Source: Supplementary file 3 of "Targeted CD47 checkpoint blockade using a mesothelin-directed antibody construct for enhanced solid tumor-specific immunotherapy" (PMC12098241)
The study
The authors build an antibody construct (SIRPα-αMSLN LicMAb) that binds mesothelin on tumour cells and carries SIRPα domains that bind CD47. They test it with human immune cells on cancer cell lines and on organoids grown from epithelial ovarian cancer patients.

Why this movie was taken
It appears to belong to the live-cell imaging of patient-derived organoids co-cultured with freshly isolated human NK cells. In the organoid assay there were 5 NK cells per tumour cell, with antibody at 50 nM and IL-2. The file has no descriptive caption and the frames carry no treatment label, so it is unsure whether this is the LicMAb condition or a control. It is a single greyscale transmitted-light field (the paper describes phase contrast for still images), with no fluorescent marker. There are 4 frames; the printed clock runs from 0:00:00 to 0:43:18, read as h:mm:ss, so about 14 min apart if evenly spaced. Scale bar 200 µm.

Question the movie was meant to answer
Do the organoids change in shape, position or integrity during the recorded period, and if so how?

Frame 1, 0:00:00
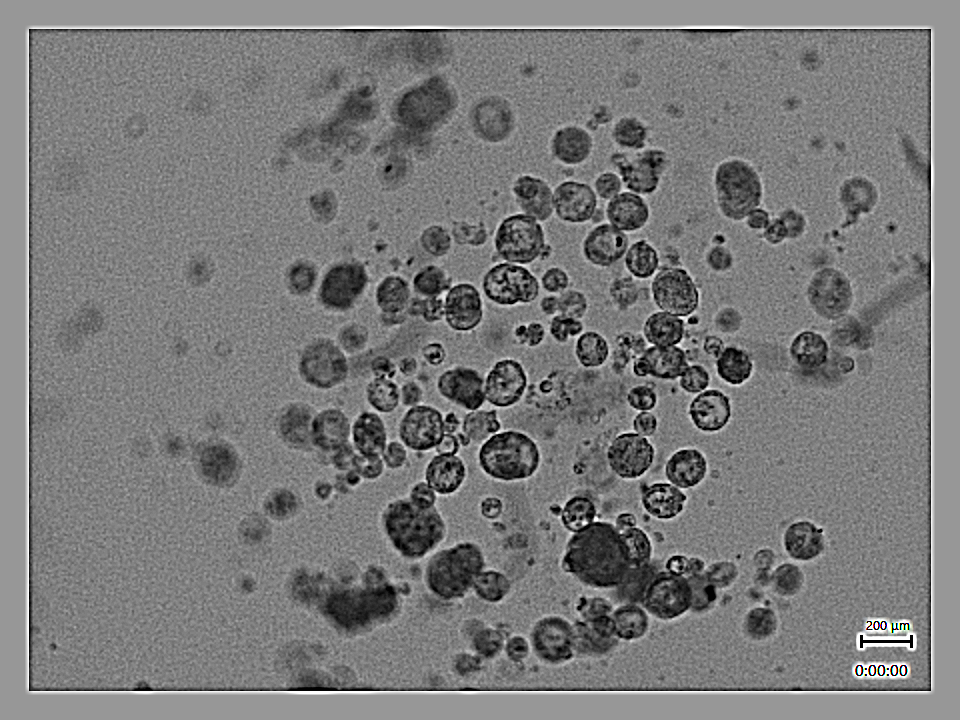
Tumour cells from an ovarian cancer patient have grown here into three-dimensional organoids, closed epithelial balls held together by cell-cell junctions and typically supported by a basement-membrane-like gel. Many have a sharp, smooth rim around a paler, mottled interior, which suggests an epithelial wall around a lumen, with folds or shed cells inside; others are uniformly dense and probably solid or filled. Most measure roughly 70 to 230 µm, and they lie at different depths, since some are sharp and others blurred, as expected if they are suspended in gel.

The experiment adds human NK cells. In other work, NK cells bind antibody-coated targets through CD16 and release perforin and granzymes, which drive target cells into apoptosis. The LicMAb should direct this to mesothelin-bearing cells; its SIRPα domains block CD47, a brake best known in macrophages. NK cells, under 10 µm across, would be only specks at this scale, so I cannot identify them or any contact with confidence.

At the start most organoids have intact outlines. A few irregular clumps, and a loose patch of granules near the centre, may be debris or an organoid that had already broken up. Killing would probably show as ragged rims, shed cells or collapse, but the treatment is unknown.

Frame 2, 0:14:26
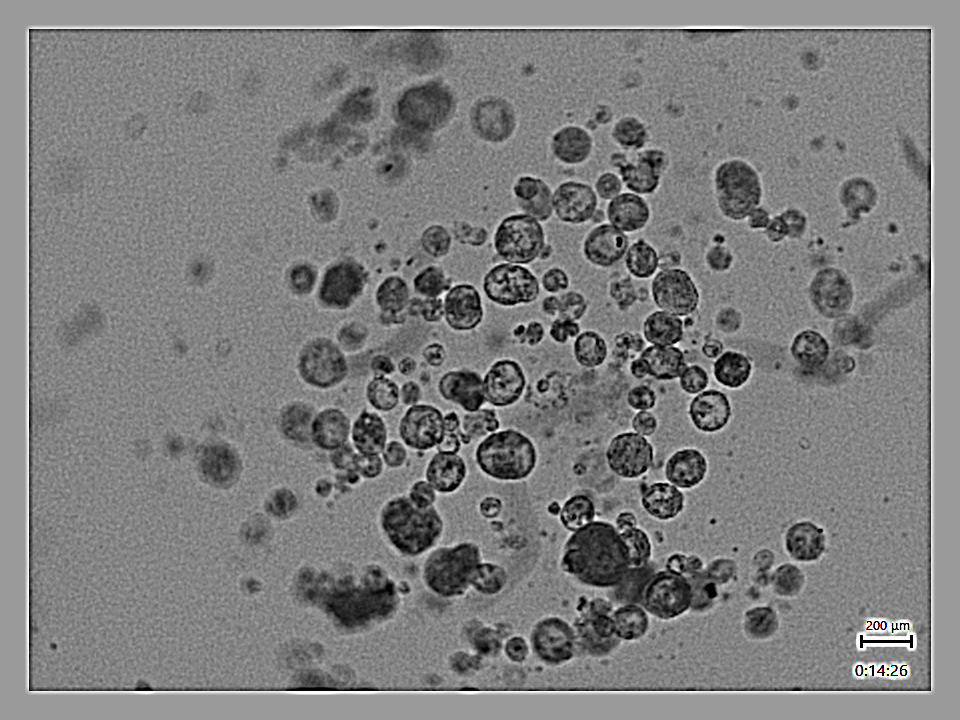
Over these 14 minutes most organoids hold together: they keep their size, closed rim and internal mottling, so their cell junctions and walls appear intact. None visibly bursts or collapses. The loose granular patch near the centre keeps nearly the same arrangement, supporting the idea that it is old debris rather than an organoid now breaking up.

The organoids do shift by up to about 10 µm, and not all in the same direction: several in the lower centre and lower left move one way while some at the far right move slightly the other. This suggests local gel relaxation or settling rather than stage drift alone. The loosely built bodies change outline more. The ragged lower-left clump, about 450 µm long, draws in by some 20 µm along its length, and a small mottled body in the upper centre, without a sharp rim, loses a little of its visible area. The dense organoid beside a pale-centred one, which already has a paler side, shows a rounder lower lobe. They may be turning, tightening or shedding cells, though a small focus change could also reveal different parts.

In microwells, NK cells took from 12 minutes to almost 3 hours to lyse antibody-coated targets (PMC8008054), so early attack without visible damage remains possible. I still cannot identify NK contacts.

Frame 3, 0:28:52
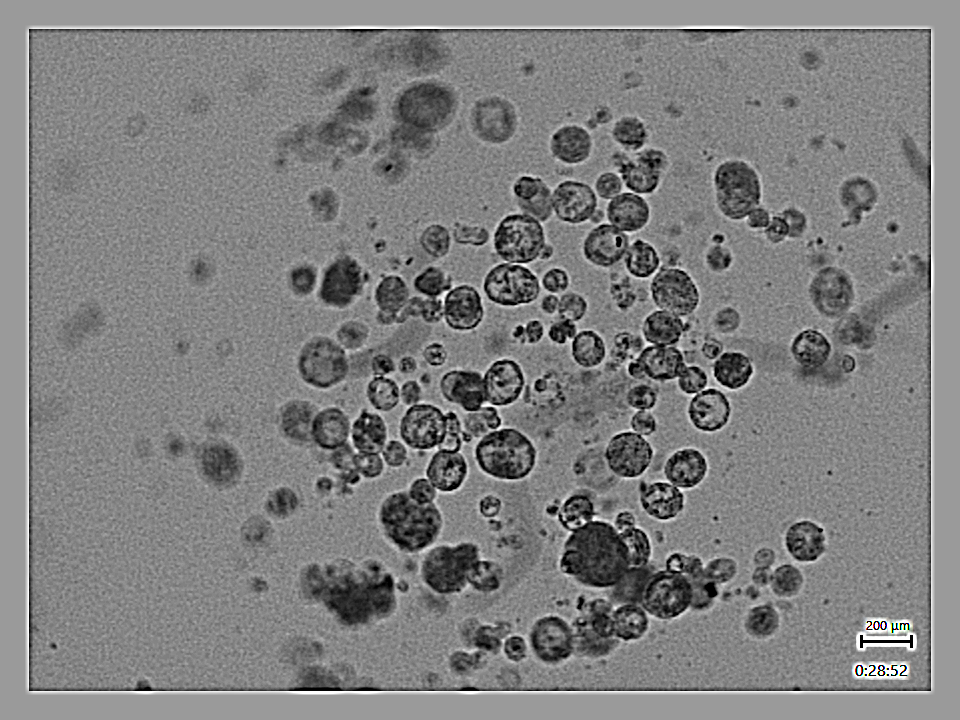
Most organoids still keep their walls: the smooth-rimmed, mottled ones remain closed and about the same size, with no clear rupture or collapse. Any NK attack has therefore not visibly opened these epithelia by 29 minutes, which does not exclude early apoptosis.

The main movement is shared by the lower-left group. The ragged clump travels about 15 µm in these 14 minutes, and the two dense organoids beside it go about 13 µm in much the same direction, while organoids elsewhere mostly move only a few micrometres. Neighbours moving together suggest that a patch of soft gel is deforming and carrying them, more than each body rolling on its own. Within the group the clump shortens further, by about 25 µm, without visibly dispersing, and the big dense organoid becomes rounder; partial turning or tightening could explain both.

The dense organoid beside the pale-centred one now shows its paler lobe and a dark lobe below more clearly. Its neighbour, and most other organoids, also become more sharply defined, so a small change of focal depth probably contributes and turning is not established. The small mottled body in the upper centre loses a little more visible area and shows wider gaps between its granules, as loosening or cell loss might produce. The central granular patch shifts slightly but remains debris-like.

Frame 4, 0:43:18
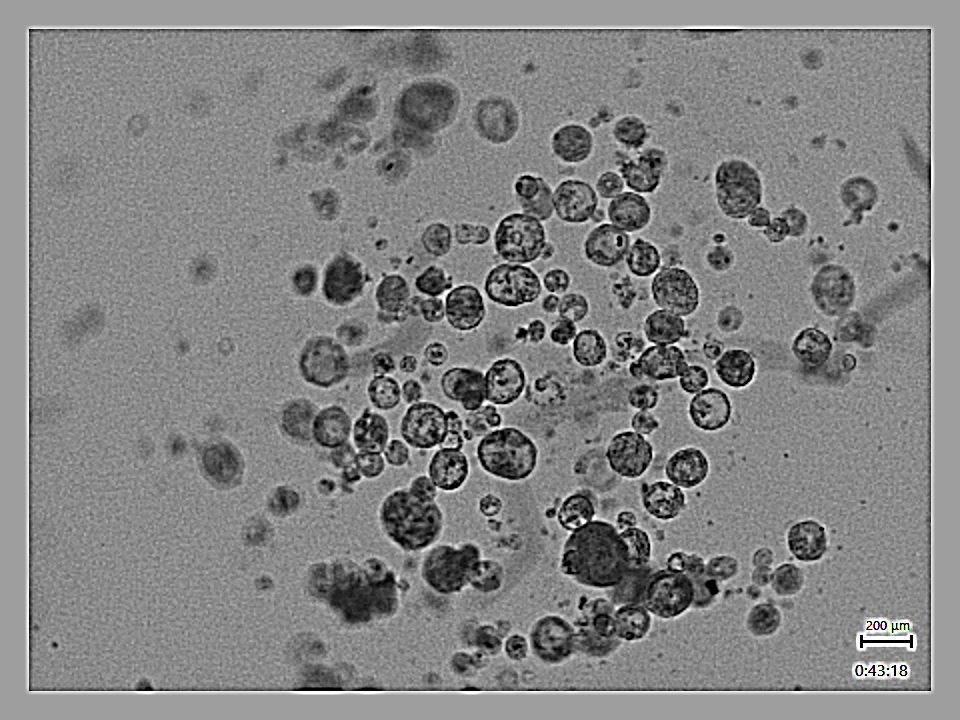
The smooth-rimmed organoids reach 43 minutes with their epithelial walls intact: they keep closed outlines and nearly the same diameter, and none visibly bursts. Nearly all bodies shift together by about 5 µm in one direction, which points to the stage or whole gel moving rather than the organoids. The lower-left dense organoids now move little beyond that common shift, so their earlier joint movement has largely stopped. The ragged clump still advances slightly and shortens by roughly another 25 µm but stays together, and the granular patch again persists, as expected of old debris.

The exception to the stable sizes is the small mottled body in the upper centre, whose visible area falls by about a further 10 to 15% and which now looks like an open cluster of granules. It may be loosening or losing cells, but it never had a sharp rim and a depth change could thin its image.

The dense organoid beside the pale-centred one again changes its profile, its lower dark lobe rounder against the pale lobe, and some smooth organoids show rearranged mottling inside unchanged rims. Most organoids sharpen again at this step, so depth change probably accounts for part of this; slight rotation or moving luminal material remains possible.

Overall, walled organoids show small movements without visible loss of integrity. Apoptosis inside intact walls would need a death marker to detect, and without a treatment label this neither supports nor refutes LicMAb-driven killing.

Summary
Ovarian cancer cells from a patient have built three-dimensional organoids, with cell-cell junctions holding each one together. Pale-centred bodies with sharp rims are probably epithelial walls around a lumen, and dense ones are probably solid or filled. NK cells, if present, are too small to identify here. In other work, they bind antibody-coated tumour cells through CD16 and release perforin and granzymes, and the LicMAb is designed to direct this to mesothelin-bearing cells.

From 0:00:00 to 0:14:26 most organoids keep their size and closed rims and shift only slightly, not all in one direction. By 0:28:52 the lower-left group, a ragged clump and two dense organoids, has moved together by about 20 µm, probably carried by deforming gel. From 0:28:52 to 0:43:18 nearly the whole field shifts by about 5 µm together, which is probably stage or whole-gel movement. The ragged clump shortens at each step, from about 450 to 380 µm, without dispersing. Walls still look intact at the end, while some interiors show rearranged mottling. Most organoids become sharper over the last two intervals, so a small depth change explains part of these differences. The granular patch near the centre, already loose at the start, persists.

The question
The walled organoids keep their shape and integrity: they stay closed and nearly constant in size across all four frames, and none clearly ruptures or collapses. Most move by a few micrometres, up to about 10 µm for many; the lower-left group moves roughly 20 to 28 µm in all. Change is concentrated in loosely built bodies: the ragged clump draws in, and a small mottled body in the upper centre loses about 15 to 30% of its visible area and opens into a granular cluster. Turning, tightening, cell loss and depth change cannot be separated there.

The movie answers the descriptive question partly. It cannot show NK killing, its absence, or a LicMAb effect, because the treatment and cell death are unlabelled and 43 minutes is short: in microwells, lysis of antibody-coated targets took from 12 minutes to almost 3 hours (PMC8008054). Two longer movies of the same paper, also without a treatment label here, likewise show little visible damage in their first 43 minutes. By about 4.5 hours a granular haze surrounds the central organoids, and by about 10 hours several small ones can no longer be made out.

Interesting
First, the small mottled body in the upper centre shrinks at every step while well-rimmed organoids of similar or larger size do not. Early disintegration of a weakly bound organoid is possible, but so is focus, so confidence in the visible change is high and in the cause low. A death dye with confocal stacks would decide.

Second, the dense organoid beside the pale-centred one already has a paler side at 0:00:00, and its pale and dark lobes become clearer in later frames. A two-part body near the top also becomes clearer. Overlapping organoids coming into focus or turning are likelier than a lumen opening, with moderate confidence. Similarly, a small irregular body in the upper centre looks like adjoining spheres at 0:14:26 and a single elongated capsule at 0:28:52 and 0:43:18; it sharpens at the same step as most of the field, so fusion has low confidence. Mixing differently labelled organoids would test it.

Third, an organoid in the upper centre keeps a compact dark inclusion at nearly the same place inside its rim throughout. It may be luminal debris or dying cells, and its stability argues against large rotation of that organoid. Confidence in the persistence is high, in its identity low. Actin, nuclear and caspase-3 staining would help.

